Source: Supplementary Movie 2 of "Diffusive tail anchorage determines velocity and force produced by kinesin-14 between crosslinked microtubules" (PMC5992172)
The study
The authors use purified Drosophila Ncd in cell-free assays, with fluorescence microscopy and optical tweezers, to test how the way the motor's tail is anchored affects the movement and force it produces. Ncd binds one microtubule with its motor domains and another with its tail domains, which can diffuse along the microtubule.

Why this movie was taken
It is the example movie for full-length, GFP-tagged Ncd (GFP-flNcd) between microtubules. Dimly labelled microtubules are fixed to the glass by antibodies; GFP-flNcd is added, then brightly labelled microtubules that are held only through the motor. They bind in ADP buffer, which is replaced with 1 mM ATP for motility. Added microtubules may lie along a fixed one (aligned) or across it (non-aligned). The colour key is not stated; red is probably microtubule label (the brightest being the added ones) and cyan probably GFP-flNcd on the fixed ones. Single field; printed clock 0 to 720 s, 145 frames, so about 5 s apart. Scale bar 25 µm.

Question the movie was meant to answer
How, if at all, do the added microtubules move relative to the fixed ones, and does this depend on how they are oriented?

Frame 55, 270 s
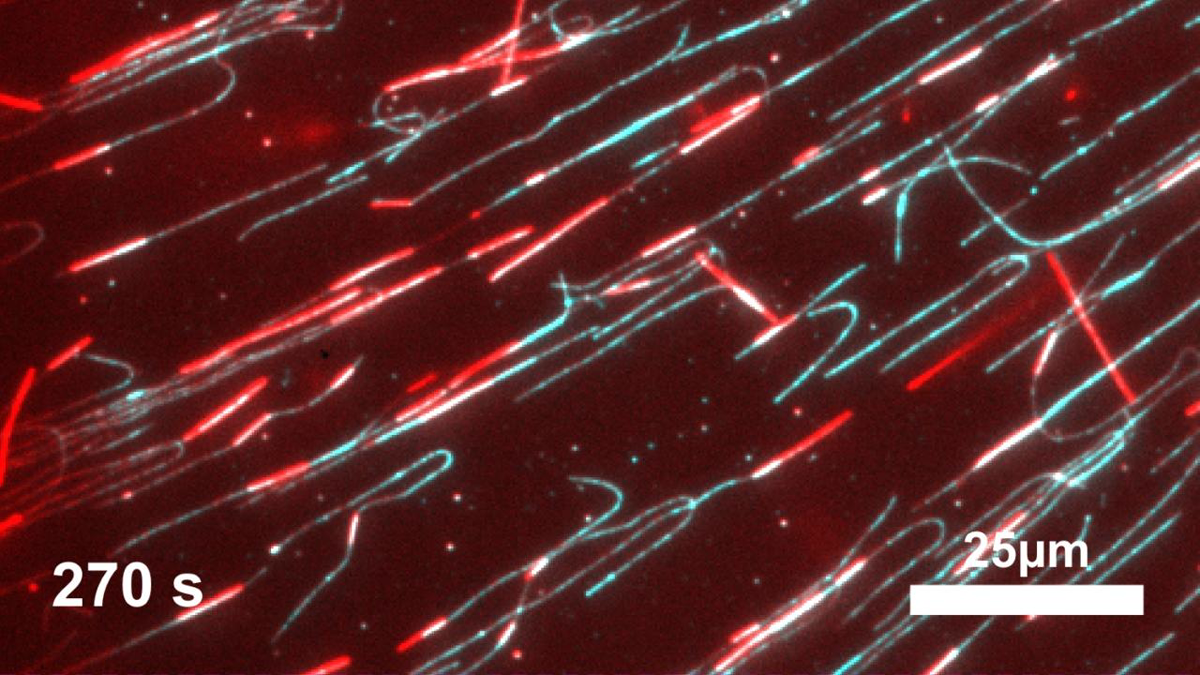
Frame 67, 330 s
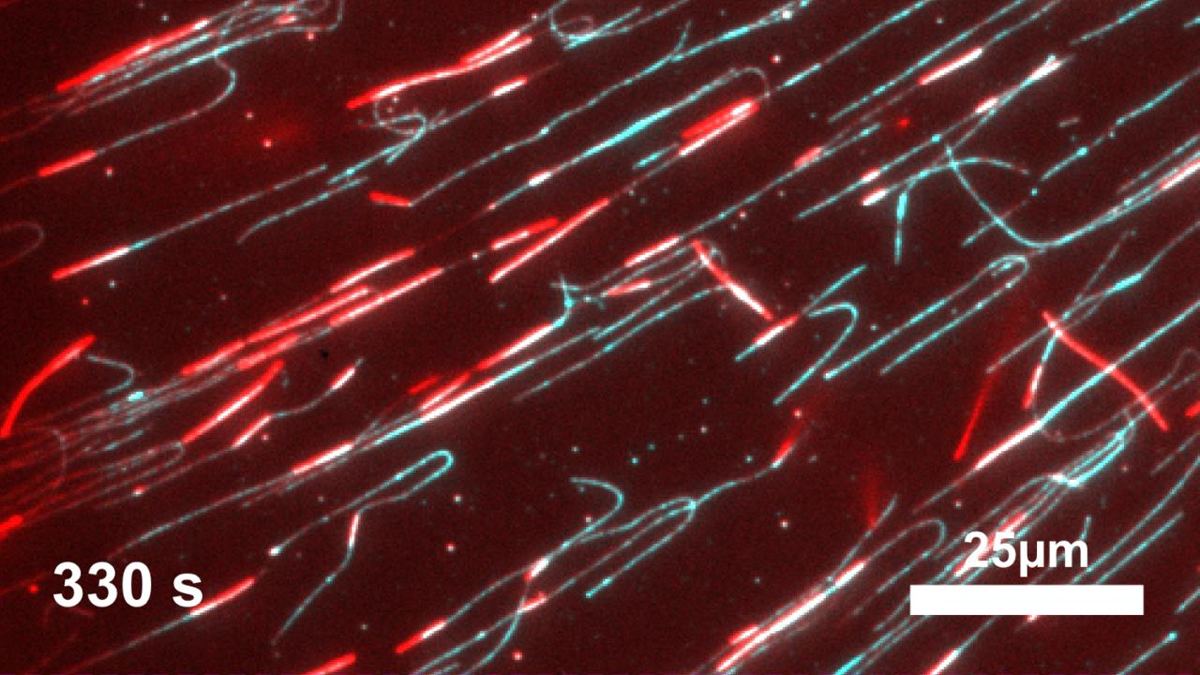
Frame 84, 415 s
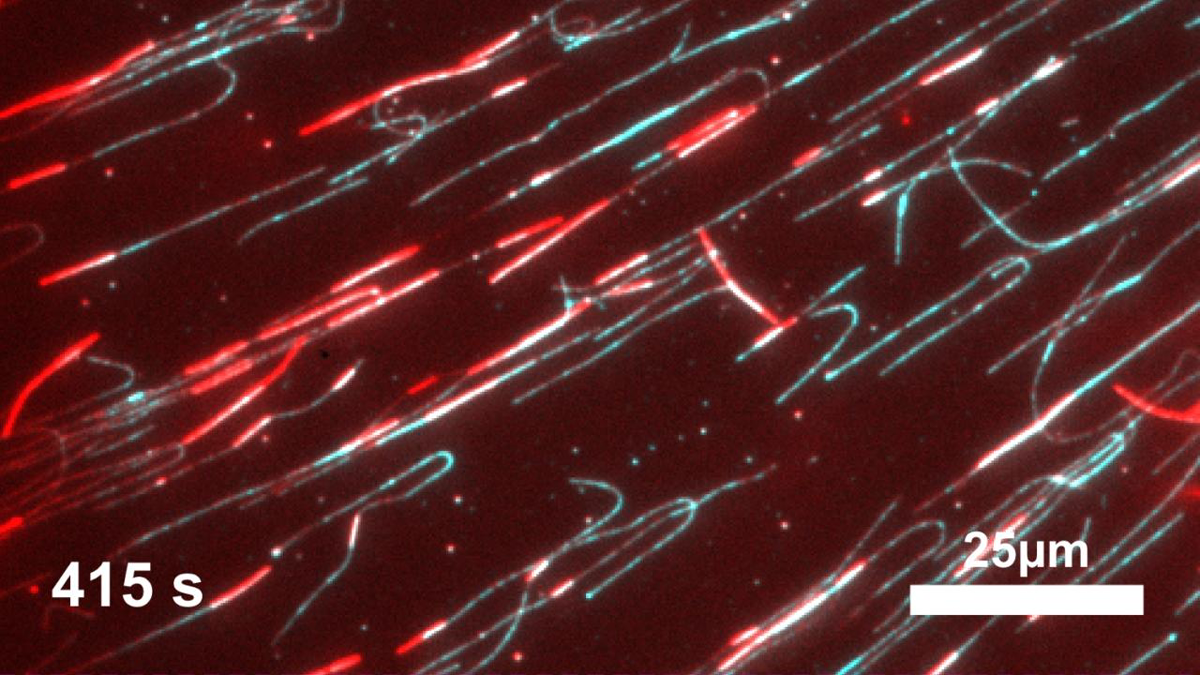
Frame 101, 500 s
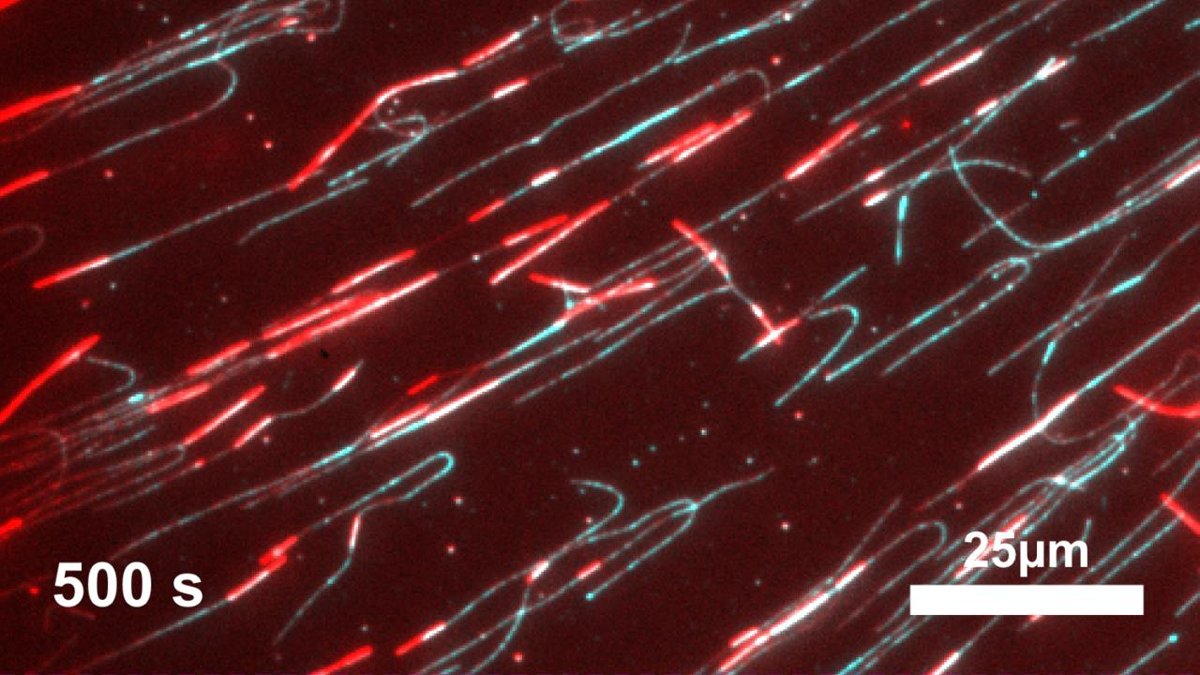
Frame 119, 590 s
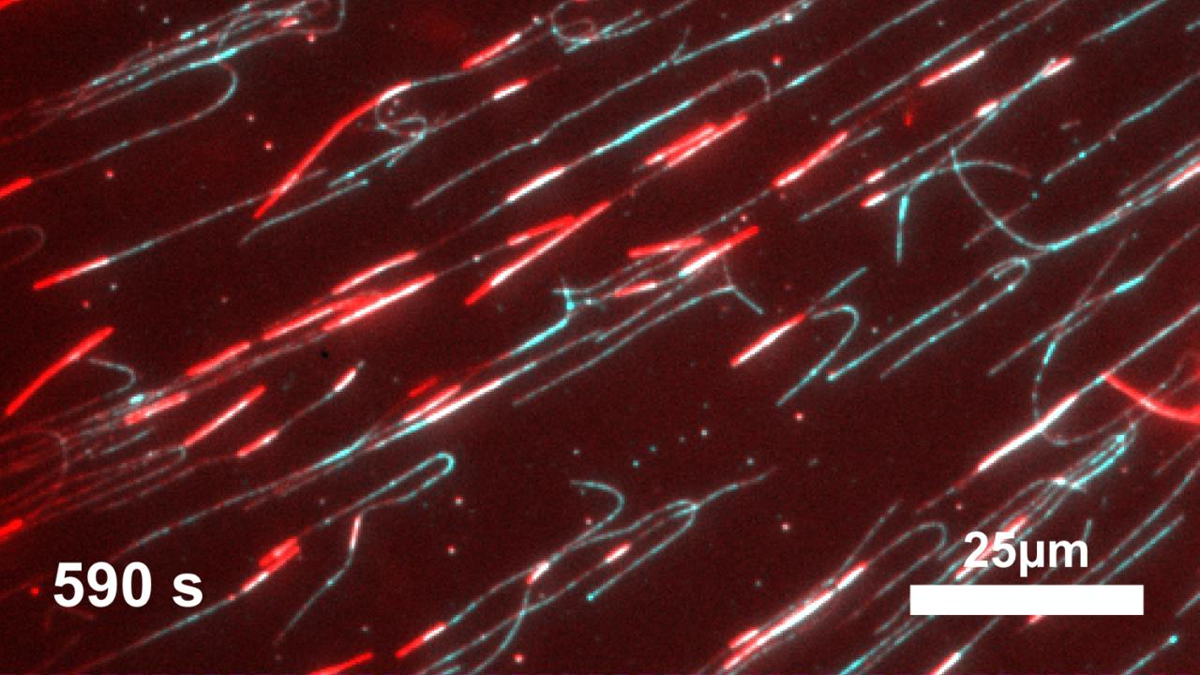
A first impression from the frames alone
Aligned microtubule decelerates smoothly to near arrest after overrunning its track, with micrometres of overlap left. The filament runs at about 45 nm/s until its front passes the apparent track end (near 330 s), drops to about 13 nm/s by 415 s, and barely moves from about 530 to 720 s. The approach looks gradual, unlike a snag, and other filaments stay fast, so ATP depletion is unlikely. Several micrometres remain overlapped, so it is not simply running out of contact. Inference: Ncd crowds at the track end or trailing end, or confined diffusing tails give an opposing force that balances stepping at a finite overlap.

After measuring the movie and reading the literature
One sliding microtubule brakes and stops, still overlapping
One microtubule pushed along a fixed one by the motor Ncd braked smoothly and stopped with two thirds of its length still overlapping, but only one of five other overrunning filaments did something similar and two slid off completely, so the stop looks local rather than a rule.

What could not be tested comes first: polarity is unmarked, the number of fixed microtubules under the filament is not established, and there is one clean event. The motion is real; its cause is open.

Ncd slides antiparallel microtubules. The focal filament, 8.6 um long, travels at about 45 nm/s, then brakes to near zero with about 2.9 um hanging free and 5.7 um overlapped. A constant speed followed by exponential decay (113 s) fits better than straight segments. The track end is stationary, so this is not drift.

Two measurements change the first reader's account. In the smooth fit braking begins about 45 s before the front reaches the track end, as the rear crosses a fixed border where bare-track GFP falls by about half; the segmented fit puts it later, so the timing is only suggestive. And motors do not pile up: the track end is the dimmest part of the overlap, and bleach-corrected density stays flat through braking while total GFP falls. That contradicts end crowding and gives no support to compaction of retained motors. What survives is a soft balance: after arrest both ends still shift together, about ten times more in covariance than static filaments J and N.

The other overrunners narrow the claim. Of six followed, two (focal and D) stopped with overlap left and no visible contact, at very different overlaps (about 5.7 and 2 um). C stopped once its tip had reached another track. F paused, resumed and slid to zero overlap; H sped up as its overlap shrank and left; E was still moving when the movie ended. A general overlap feedback by Ncd is therefore unlikely here.

A local load is more likely. A composite track would explain the GFP borders and early onset, but red intensity does not double and speed did not change when the front entered that zone. Drag of the free end or a soft tether is nearly as likely; Ncd is weak (median stopping force below 1 pN). The ideal-gas force from confined motors would be only 0.06-0.2 pN. ATP loss is excluded by filaments still moving late.

The source paper does not report this: Figs 2, 3 and 4 and the supplement show no speed against remaining overlap, and finite-overlap arrest appears only with added Ase1. Slowing into stable overlaps is known for HSET, Ncd with Ase1, and PRC1-Kif4A (the HSET paper itself could not be opened). What remains new is one Ncd-only event, without density increase and of unknown cause. Polarity-marked single tracks and many overruns would decide it.

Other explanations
(1) Weak nonspecific drag of the overhang on glass or antibodies, or a soft tether, about 30%. For: load grows with overhang, ends stay mobile, under about 1 pN is enough, varies between filaments. Against: smooth law over 200 s; slowing may start before overrun; D kept 62-69 nm/s through the first few um of overhang. (2) Overlap-length feedback by Ncd alone, as published for HSET, about 15%. For: speed falls with overlap (rho 0.90, and 0.74 within 330-530 s; both simply change with time), exponential approach, mobile stop, D also stops. Against: H sped up from 11-13 to 19-24 nm/s as its overlap shrank from about 4.7 to 3 um and left; F paused at about 2.6 um overlap, resumed at 67 nm/s and reached zero overlap; overlap GFP density flat; speed about halves before 10% of overlap is lost; focal and D stop at very different overlaps (5.7 and 2 um); ideal-gas N kT/L about 0.06-0.19 pN, below the 0.6 pN or so median in Fig. 4a but not excluded for a weak pair. (3) Crowding at the track end, about 3%: GFP lowest there. (4) ATP loss or photodamage across the field, under 3%: C and D moved at about 50-69 nm/s at 520-600 s and E at 37-103 nm/s after 655 s. (5) Drift or tracking artefact, under 1%. The rest is unassigned.

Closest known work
Nearest opened: PMC6200392 (PRC1-Kif4A, passages read): constant speed, then slow-down and stall at merging end-tags with stable overlap; it also describes slow-down for Ncd plus Ase1 and for human HSET, each with rising protein density. Same: kinematics. Different: proteins, and here no end-tag and no density rise. PMC5700410 (Braun 2017, HSET): tried, not in the open collection, so known only through PMC6200392. PMC5992172 (source, opened): Ncd stops only with Ase1 or external load. PMC7244531 (Ncd helical sliding, passages) and PMC13265731 (HSET, passages): no matching result in the passages read. What is left as new: one Ncd-only event with smooth arrest and flat motor density, cause untested.

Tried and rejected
End crowding (GFP profile); motor retention (bleach-corrected total and density); rigid snag (co-fluctuation); ATP loss (C, D and E still moving late); drift (stationary track end). General overlap feedback: tested on F and H, came out against. A drive-on-one, drag-on-another track model is not established, since red does not show two filaments. D's rear (GFP) is noisy, so its final overlap of about 2 um is approximate. The first automatic tracking of F had an error at 290-330 s; repeated with a fixed threshold in a check.

